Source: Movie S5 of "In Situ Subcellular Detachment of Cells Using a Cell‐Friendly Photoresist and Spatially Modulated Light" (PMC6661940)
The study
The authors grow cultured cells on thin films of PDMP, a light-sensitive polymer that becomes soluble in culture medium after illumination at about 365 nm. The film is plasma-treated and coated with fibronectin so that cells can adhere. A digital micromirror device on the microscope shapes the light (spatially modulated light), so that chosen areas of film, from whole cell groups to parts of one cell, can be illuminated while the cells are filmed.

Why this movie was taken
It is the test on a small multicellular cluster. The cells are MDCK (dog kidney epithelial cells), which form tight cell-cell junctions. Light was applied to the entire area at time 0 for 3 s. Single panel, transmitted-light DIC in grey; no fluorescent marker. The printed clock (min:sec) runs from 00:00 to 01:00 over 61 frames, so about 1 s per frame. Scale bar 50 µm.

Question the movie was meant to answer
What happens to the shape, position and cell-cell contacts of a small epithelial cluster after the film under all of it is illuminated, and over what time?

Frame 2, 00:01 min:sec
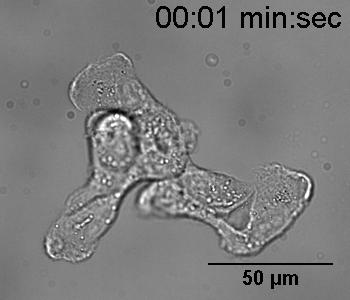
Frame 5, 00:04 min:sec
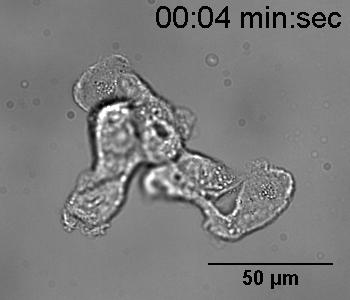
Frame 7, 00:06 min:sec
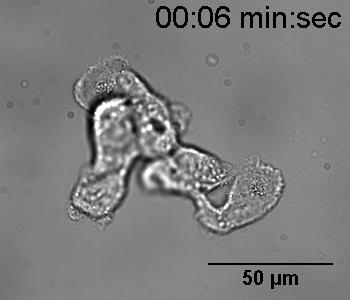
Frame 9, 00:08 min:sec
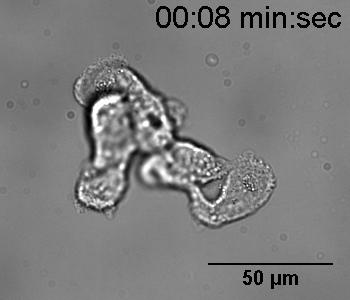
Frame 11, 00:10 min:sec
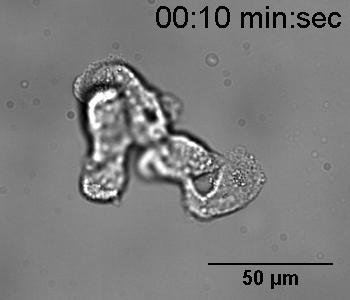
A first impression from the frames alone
A dark, round inclusion forms inside the body during the first seconds and persists. Seen: no such feature is present at 00:00. An irregular dark patch is present at 00:01, condenses by about 00:04-00:10 into one sharply bounded spot a few micrometres wide, and then travels with the body for the rest of the minute. The notes never mention it. Established: cells that lose spread area quickly must store surplus membrane and fluid, and vacuole-like dilations at the ventral surface are known after abrupt substrate shrinkage. Inference: this may be such a dilation, fluid trapped between or beneath contracting cells, or a small gap between neighbours. A dark lens effect from a bulging, defocused cell is also possible.

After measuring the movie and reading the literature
Dark spot in a released cell cluster
When one small kidney-cell cluster was released from its surface, a persistent dark spot about 5 micrometres wide appeared in one cell, but it darkened in step with the cluster's out-of-focus dark rim, so the film cannot show whether it is a new fluid pocket, a fold or gap, or an optical effect.

The deciding tests, a focus sweep and a dye in the medium, cannot be run on this movie. What follows concerns one spot in one cell of one cluster.

A group of MDCK cells sits flat on a film that dissolves after a flash of light, and then pulls itself together. In the flat cell beside the tall one a dark patch appears. Nothing comparable is visible in frame 1. It is present in frame 2, almost black by frame 12, and can be followed to frame 61. It is the darkest compact patch inside the cluster at frames 11, 14 and 20, though not at the end. The first reader's description needs correcting: the patch begins as a slot three times longer than wide and is round only by about frame 28. Its equivalent width stays near 5 µm while the cluster loses more than half its area.

While the spot darkens, its depth stays about 1.3 times that of the dark rim outside the cluster (correlation 0.98, frames 3-20). Two stationary specks keep their appearance, so the microscope probably did not refocus; the cells thickened and rose (inferred). The authors explain dark rims around released HeLa cells the same way. The darkening alone is therefore no evidence of a growing vacuole. Against a purely optical reading, the spot later fades while the rim does not, and it travels with the cell at steady size. A fold, dimple or small gap fits the slot shape best; an older inclusion or a new fluid pocket remains possible. Filling and rounding together would give the same co-variation.

Vacuole-like dilations are known in cells that lose area or water, but the published ones formed where water was confined against the substrate (PMC4490354). Here the film dissolves, so that mechanism does not carry over directly. Giant vacuoles in detached epithelial cells take hours and need actin disruption (PMC11542918).

None of five other movies shows such a spot by eye, but only one, a single HeLa cell, is a comparable full release. The paper does not discuss the spot in the passages read, yet Figure 2F '60 s' displays it. That panel resembles movie clock 10-15 s, so either label or clock is wrong and the speed of formation is uncertain.

Verdict: the sighting is real; the vacuole reading is untested and is not the likeliest one.

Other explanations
1) New fluid pocket such as a vacuole-like dilation (about 20%). For: appears on release, slot rounds at constant apparent width, as trapped fluid might. Against: only 1; 0 of 1 in the comparable HeLa release; published dilations are spherical caps driven by water confined at the substrate, and stretch release gave reservoirs and tubules (PMC4490354), whereas here the film dissolves.
2) Pre-existing vacuole or other inclusion made visible by defocus (about 20%). For: an in-focus frame 1 could hide it among granules. Against: no outline in frame 1 or Fig 2F '0 s'.
3) Pure lens effect without local structure (about 15%). For: rim co-variation. Against: the spot travels with its cell as one object and keeps its size for 60 frames.
4) Other, including light damage (about 5%). S2 gave 10 s light on PMMA with no such spot, in one HeLa cell.
5) Splice, drift or compression noise: excluded; the track is continuous and two specks are stable.
The remaining 40% is the fold/gap reading in the best explanation. These are judgements, not measured frequencies.

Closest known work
Nearest: PMC4490354 (opened by keyword passages). Same: adherent cells that suddenly lose area or water form membrane invaginations, including vacuole-like dilations. Different: controlled stretch or osmotic change, membrane dye, still attached. Left as new, if real: one such pocket after complete loss of the substrate; not shown here. PMC10165398 (opened by keyword passages): HeLa rounding on detachment; slow enzyme method, no vacuole passage returned. PMC11542918 (opened by keyword passages): giant vacuoles in matrix-detached epithelial cells; hours and actin disruption. PMC13370384 (abstract opening only): MDCK contact rupture under stretch, not release.

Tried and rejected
Focus drift (two specks unchanged). Frame splice (area falls smoothly apart from a larger first step). A forerunner in frame 1: none found, but focus and granules limit the search. Fig 2F as a second focal plane: unresolved rather than rejected; downsampled frames 11-14 look like the '60 s' panel, but the '0 s' panel has a stronger dark rim than frame 1. First tracking script failed on image shape and was rerun. Literature searches for vacuoles on light or enzyme release found no direct match.

